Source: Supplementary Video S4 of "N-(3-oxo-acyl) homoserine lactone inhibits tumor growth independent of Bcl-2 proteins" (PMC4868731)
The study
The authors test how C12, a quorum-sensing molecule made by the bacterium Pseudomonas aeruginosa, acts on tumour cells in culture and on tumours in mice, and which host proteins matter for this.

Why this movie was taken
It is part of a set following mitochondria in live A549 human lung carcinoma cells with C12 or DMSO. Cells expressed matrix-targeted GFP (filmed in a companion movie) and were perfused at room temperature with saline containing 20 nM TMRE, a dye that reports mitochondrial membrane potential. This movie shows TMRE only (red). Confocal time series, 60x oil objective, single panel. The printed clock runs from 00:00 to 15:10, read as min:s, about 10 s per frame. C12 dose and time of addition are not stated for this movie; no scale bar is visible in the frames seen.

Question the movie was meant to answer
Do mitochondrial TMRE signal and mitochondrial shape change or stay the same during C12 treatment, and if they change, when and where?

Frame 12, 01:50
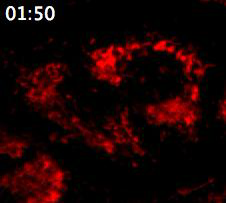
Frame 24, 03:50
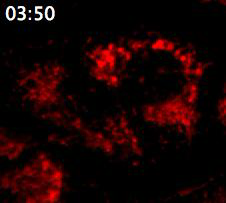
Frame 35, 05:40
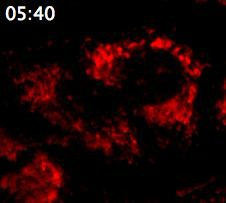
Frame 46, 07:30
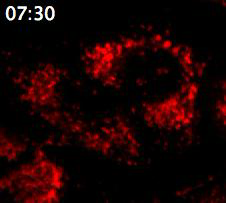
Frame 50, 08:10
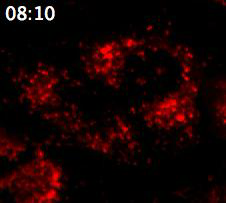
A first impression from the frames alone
A spot over the nucleus gains TMRE while most mitochondria around it lose theirs. Seen: barely visible at 00:50, a sideways-elongated doublet at about 07:20 to 09:00, and a compact bright spot from about 10:20 to the end, nearly stationary within the nucleus. Per the notes it rises more than twofold and has no detectable matrix GFP. It starts rising before the collapse, so dye released by depolarized mitochondria cannot be the whole cause. Inference: dye binding in a nucleolus, a GFP-poor mitochondrion in a nuclear groove or above the nucleus, or another dye-trapping organelle.

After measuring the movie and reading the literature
Spot over nucleus brightens as mitochondria lose dye
In one lung cancer cell given a bacterial signal molecule, one spot over the nucleus with no detectable mitochondrial marker roughly doubled its membrane-potential dye signal while every marked spot counted lost dye, but the movie cannot tell whether it is a nucleolus or an unmarked mitochondrion.

What this spot is cannot be settled from the movie. A nucleolar marker, a z-stack and an FCCP step are needed, and none exists in these files. There is one spot, in one cell, in the only C12 TMRE movie.

The spot is real. It sits over the nucleus for 15 minutes and doubles in net TMRE (25 to 50), against a late maximum of 4.7 at 33 other nuclear positions. Of 75 puncta present at the start it is the only one that gains at least 1.5-fold: 0 of 58 GFP-bearing and 0 of 16 other GFP-poor puncta do. In vehicle 1 of 69 does (2.38-fold), so such a gain is rare but not unique to C12. Matrix GFP at the spot is near zero, although the codec may hide a weak signal.

The timing needs correcting. The cell drifts by about 7 pixels, which made most of the rise reported before the drug. In the cell frame the spot is nearly flat until C12 starts at 5 minutes; a smaller disk leaves a modest early rise. It steps up near frame 36, before the chain collapses at frames 45-47, and gains the other 57% afterwards. The step coincides with a field-wide rise, but spot changes do not follow the GFP field (r=0.11), so focus is not shown to be the cause either.

The 'doublet' is two objects. The right one carries GFP and loses TMRE, as does another GFP-bearing spot over the same nucleus. Marked mitochondria here depolarise; this spot does not. Its late compact shape is cut at a likely compression boundary.

Released dye binding a nucleolus is my leading reading, at 45%. It rests on analogy: thioflavin T and the probe PQ move to nucleoli on depolarisation. Against it, the first step precedes the collapse, only one spot appears, and the neighbouring nucleus-like area shows none. A GFP-poor mitochondrion near the nucleus is the main rival (30%): the GFP-negative neighbour and the GFP-poor flank keep most of their TMRE, and some GFP-poor regions brighten, although none of 16 comparable puncta did. Focus change remains at 15%.

The paper does not mention or plot the spot; Supplementary Figure S5 shows only whole-cell traces. The nearest known result is thioflavin T in HeLa (PMC10679866). What could be new is only that TMRE at 20 nM might do the same. Cause, identity and any role of C12 are untested, so this is a modest caution about reading TMRE puncta.

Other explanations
1. GFP-poor mitochondrion above or below the nucleus, in a groove or from an overlapping cell, keeping its potential: about 30%. For: GFP-negative neighbour and GFP-poor flank keep most TMRE (0.90, 0.71); pixel regions in GFP-poor places also gain, e.g. (121,87) from 16 to 63, and several in the GFP-negative cell; released dye can load still-polarised mitochondria. Against: 0 of the 16 other GFP-poor puncta gained 1.5x; early GFP/TMRE 0.011 against 0.37 for the flank; fixed position for 15 min. 

2. Focus change bringing a pre-existing object into plane: about 15% as the whole cause. For: field-wide rise at frames 31-37 in both channels, new GFP-bearing partner, L spot GFP falls 23 to 12. Against: spot changes do not follow GFP-field changes (r=0.11 for frames 25-45, 0.10 overall), and the spot rises for 9 min while mean GFP falls from 28 to 18. The vehicle 2.38x gain shows that single puncta can brighten without C12. 

3. Lysosome or other dye-trapping organelle: about 10%. No direct test; fixed position argues mildly against. 

4. Drift or compression alone: rejected as the whole cause (late 50 against null maximum 4.7), but drift made most of the apparent pre-drug rise and compression shaped the spot.

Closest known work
Nearest: PMC10679866 (opened, passages): thioflavin T in HeLa leaves mitochondria on depolarisation and localises in nucleoli. Same: cationic potential dye, proposed mitochondria-to-nucleolus move. Differs: another dye with known nucleolar binding; TMRM is described there as having low nonspecific binding. 
PMC9599583 (opened, passages): probe PQ moves reversibly to nucleoli with CCCP; a designed RNA-selective probe at 10 uM. 
PMC3587568 (opened, passages): TMRM at micromolar dose in neurons; released dye permeates nuclei, a quenched nuclear pool is suggested; no nucleolar spot in the passages read. 
PMC7261938 (opened, passages): C12 lowers potential by JC-1; no nuclear dye spot in the passages read. 
PMC10627182 (opened): no match for nucleus or nucleolus. 
Left as new, if the nucleolar reading is right: TMRE itself at 20 nM, and C12 as the depolariser. Searches found no such report; they cover titles and abstracts only, so this is weak evidence.

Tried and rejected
Steady rise from frame 1 in fixed pixels: mostly drift, though r=3 leaves a small early rise. Surge at about 08:50 in a wide ROI: weak in the r=5 disk; the partner and the L spot are also transiently bright at about that time. One object splitting into a doublet: rejected, the partner carries GFP. Focus step as driver: tested by correlating frame changes with the GFP field; r=0.11, which weakens my earlier emphasis on focus. Duplicate frames: none. Codec masking of weak GFP: not excluded, because dark GFP blocks are set to near zero; 'no GFP' means below roughly 5-10 grey levels. A check returned S6; S5 is a check.

